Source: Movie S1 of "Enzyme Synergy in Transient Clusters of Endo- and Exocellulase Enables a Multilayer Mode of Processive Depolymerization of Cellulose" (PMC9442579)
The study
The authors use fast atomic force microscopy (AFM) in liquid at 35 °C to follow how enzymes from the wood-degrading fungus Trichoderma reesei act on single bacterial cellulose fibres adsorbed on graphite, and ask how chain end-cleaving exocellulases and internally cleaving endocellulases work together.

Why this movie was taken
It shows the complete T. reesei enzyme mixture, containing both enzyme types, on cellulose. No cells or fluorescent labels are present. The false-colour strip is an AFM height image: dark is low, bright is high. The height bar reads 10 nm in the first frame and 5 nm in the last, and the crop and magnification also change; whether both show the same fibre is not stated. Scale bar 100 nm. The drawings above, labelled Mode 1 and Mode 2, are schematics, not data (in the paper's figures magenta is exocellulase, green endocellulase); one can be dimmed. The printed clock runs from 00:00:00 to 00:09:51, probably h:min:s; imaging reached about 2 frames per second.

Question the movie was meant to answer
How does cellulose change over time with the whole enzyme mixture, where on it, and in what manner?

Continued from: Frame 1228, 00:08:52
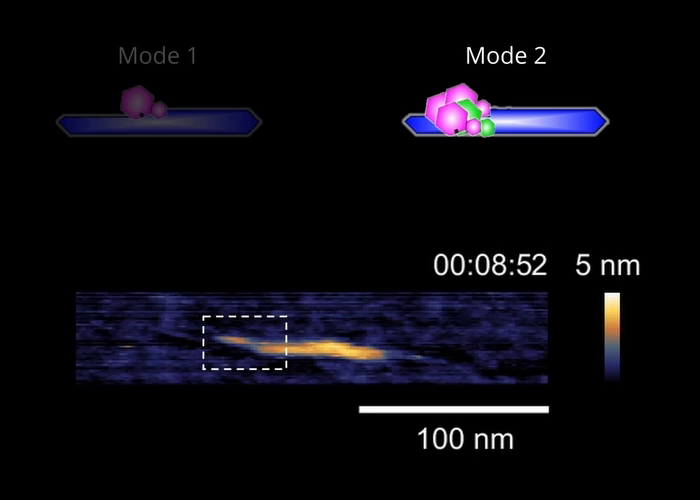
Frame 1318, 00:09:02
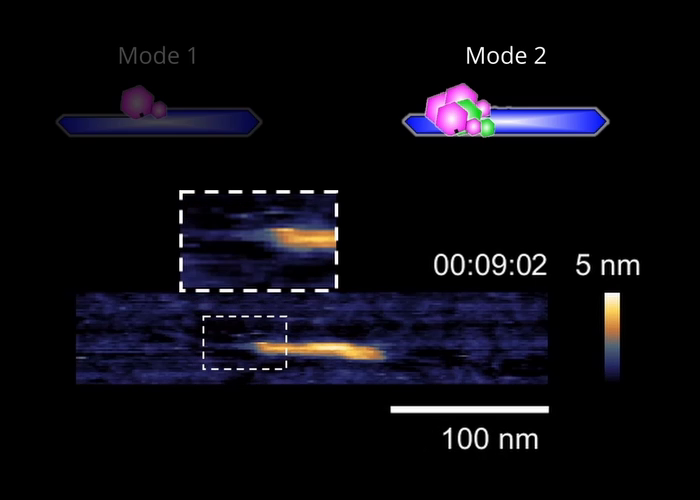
The cellulose loses the filament at its left end abruptly, while the thick core does not retreat. The filament keeps nearly its full length and about 2 nm of height until 9:00. By 9:01 only a low trace remains on the part nearest the core, with a single-line streak above where the filament lay, and by 9:02 that trace is almost gone too. Losing some 20-25 nm in one to two seconds means well over 10 nm per second, faster than the 3-7 nm per second averaged by moving Cel7A (PMC8390518; the scale bar changes here while the fibre's drawn size does not). The filament was several chain layers tall, so several enzymes would have to work side by side from more than one starting point, as endocellulase cuts would allow. A cut at the junction that released it whole would look the same.

Enzymes may have gathered earlier: at 8:54 the filament swells, with tall streaks on both flanks, and the authors circle it. By 8:55 it is slim again, so no stable cluster leads straight into the loss. Small features on the graphite beside the fibre, including a lump near the core at 8:57, also come and go within a scan or two, as visiting enzymes or tip noise would. At 9:02 the core's end briefly has a taller upper rim, possibly bound enzyme. As at 6:10, removal of thin cellulose is shown, but full-depth retreat is not.

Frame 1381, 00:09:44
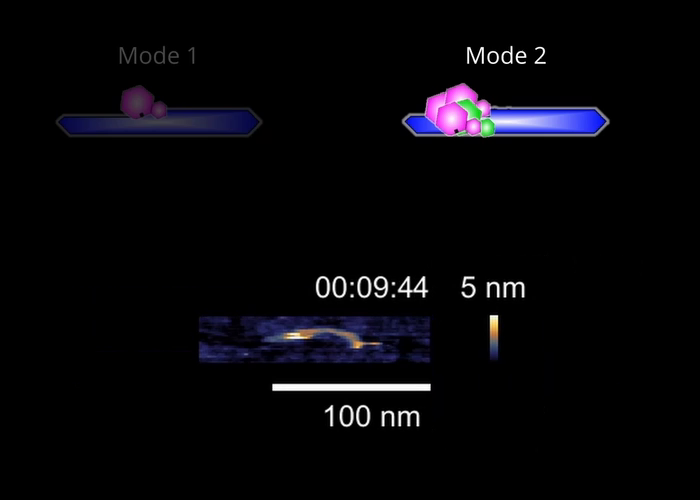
The cellulose core finally thins quickly, but it keeps its length. It holds its shape until about 9:28, so the lone bump circled on its lower flank at 9:02, gone by 9:04, leaves no measurable loss, as expected if one exocellulase removes a single chain. At 9:28 a taller lump sits midway on the upper flank, probably enzymes or a fraying strand.

By 9:38 the fibre is slimmer and lower, its crest falling from 3-4 nm to little more than 2 nm, and perhaps almost half of its volume is gone. The printed scale is inconsistent before the view shrinks at 9:33; allowing for that, the core is about 65 nm long before and 60-63 nm after, so material goes from its surface and sides rather than from an end. Losing that much in ten seconds suggests several enzymes in parallel, or a strand splitting off.

Probable enzymes visit in turn. A tall lump circled on the lower flank toward the right end at 9:36 is gone at 9:38; another appears at the left end at 9:40, is still there at 9:42, and tall streaks mark the same region at 9:44. That persistence favours a bound cluster over tip noise, which would suit the authors' return to Mode 2, although loose, moving ends could look similar.

By 9:44 the remnant is bowed into an arch, probably because so few chains remain that it bends easily and grips the graphite poorly. No steep edge has yet retreated steadily.

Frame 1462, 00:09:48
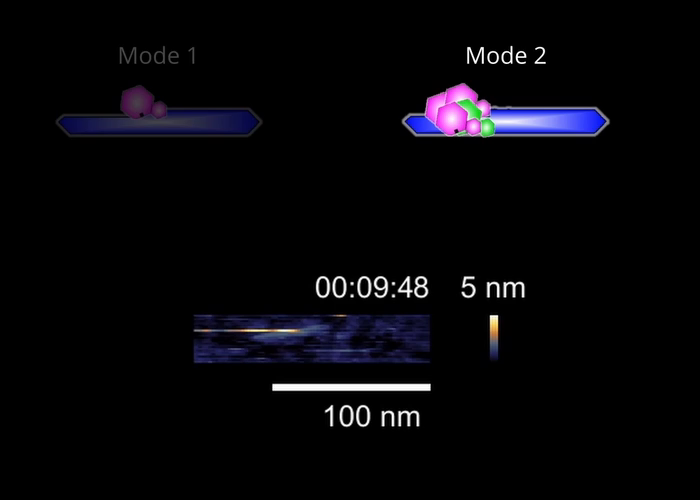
The remaining cellulose goes from its right end in steps, about as fast as a group of enzymes could manage. At 9:44 the remnant is a roughly 75 nm arch with tall streaks at its bent right end and near its left end; half a second later a tall lump lies in the hollow of the arch. By 9:45 the right limb has vanished down to graphite, some 20 nm in about a second, leaving only a faint thread at the top of the arch. Tall spots linger where the limb stood until the first scan at 9:46 and are gone by the next. They are probably enzymes left behind after digesting their substrate, though a broken-off piece drifting away would look the same.

The rest straightens by 9:47 and swings to a slant, so it is only weakly held. A tall spot is then circled near its upper right end, and the faint stretch beyond is lost within about a second. What remains sinks from about 2-3 nm to about 1.5 nm, a few chain layers. Its left end stays put even though the tall streaks near it, which may have been enzymes, are gone, so that end is an unlikely main site of attack.

This is the clearest full-depth, one-ended loss so far, but of already thinned cellulose that is moving under the tip. The line extending left at 9:48 spans one scan line, so it is not regrowth.

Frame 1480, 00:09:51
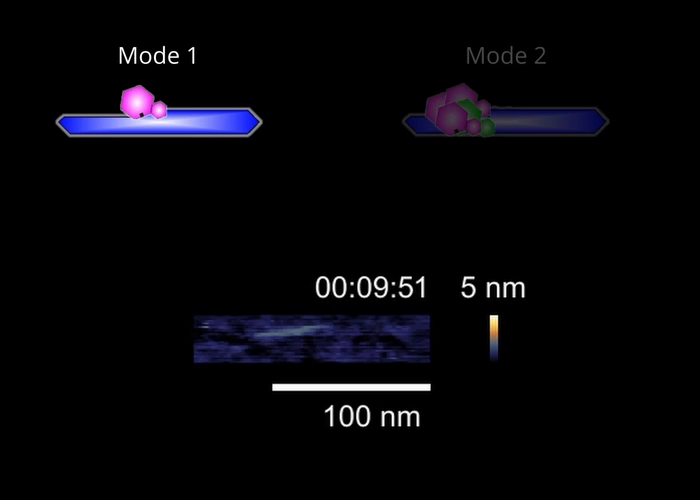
The cellulose remnant survives these last three seconds with no measurable loss, so the fast removal has paused. A slanted strip about 45 nm long and about 1.5 nm tall, probably two or three chain layers, keeps its place and length. It has also stopped swinging, perhaps because its remaining chains now lie flat against the graphite. The long streak crossing it vanished by the next scan, confirming that it was not cellulose.

No enzyme-sized lump sits on the strip, so the presumed group has probably dispersed, in line with the authors' return to Mode 1. A single exocellulase removing one chain could still be hidden in the scan noise.

Overall, this movie shows strands shifting early, then uneven surface thinning that removes most of the cellulose, broken by bursts that clear thin or weakened stretches within seconds. Cooperation between exocellulases and endocellulases would explain the bursts, but height images cannot identify the enzymes or exclude detachment of loosened cellulose.

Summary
Cellulose packs parallel glucan chains into a crystal that exposes few ends. Exocellulases are known to thread chain ends and run along them; endocellulases cut accessible internal bonds, creating new ends. Here the fibre slimmed a little at first. Between 1:51 and 1:55 about 25 nm at its left end emptied while the cellulose behind gained as much, so the end probably folded back. From 2:36 to 3:03 strands shifted on this loose part without measurable net loss.

More than half of the cellulose then went by 6:03, including a fast drop of the tall strand at 3:34-3:45, leaving a thin filament. It vanished between 6:08 and 6:10, after small lumps, probably enzymes, sat on it. The right-hand segment wasted away mostly at 6:59-7:21, leaving a core by 8:51. A second filament disappeared at 9:00-9:02. The core held until about 9:28, then thinned rapidly at nearly constant length; about 20 nm of its remnant went around 9:45. A strip about 45 nm long and 1.5 nm tall remained at 9:51. Probably many exocellulases stripped the surface, with crowded or cooperating enzymes causing the bursts.

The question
The movie answers partly. Almost all the cellulose in view is lost within about ten minutes (compare 0:00 with 9:51), unevenly: the surface thins over minutes, while ends and thin stretches vanish within seconds. The 2:31 and 6:04 frames show the folded fibre and its filament; 8:51 shows the surviving core. Most of the volume goes in stretches the authors assign to Mode 1, but the faster losses there (3:34-3:45, 6:59-7:21) remove several layers in seconds, and in the second an edge about 2 nm tall spreads some 35 nm in ten seconds. The bursts at 6:08-6:10, 9:00-9:02 and 9:45 fit Mode 2 but clear thin cellulose; the first Mode 2 episode (2:29-3:03) shows movement more than loss. No full-depth edge retreats steadily along thick cellulose. Height cannot distinguish exocellulase from endocellulase or exclude detachment. Another movie of this study supports cooperation: Cel7A alone leaves about 70% of the plotted cellulose volume after two hours, and adding the endocellulase Cel7B removes nearly all the rest within about an hour. A backward clock step after 7:33 and an inconsistent scale bar from 9:01 limit late rates.

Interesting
1. Cellulose ends twice thin to a filament about 2 nm tall that persists, then disappears within a second or two (6:08-6:10, 9:00-9:02), faster than one exocellulase runs in other work (PMC8390518). Stripping may expose enough chain ends for enzymes to assemble. Moderately sure of the pattern, unsure of the cause. Test: compare mixtures lacking endocellulases and catalytically inactive enzymes, over many fibres.

2. The core largely keeps its height until 9:28 while both sides erode, and the original dip never becomes the break. Packing, exposed crystal face or contact with graphite may protect it more than thickness does. Fairly sure that loss is uneven; the cause is a guess. Test: map crystal orientation by electron diffraction before digestion, and repeat on another substrate.

3. Cellulose can move as well as dissolve: the left end folds back at 1:51-1:55, strands shift at 2:36-2:44, and the remnant arches and swings at 9:44-9:48. Digestion may free twisted strands and weaken adhesion, helping pieces detach. Fairly sure of the movement, because the early changes conserve volume; tip force could cause it, and another movie of the study labels a shifting fibre "AFM Tip". Test: vary tip force, and image without enzymes or with inactive ones.

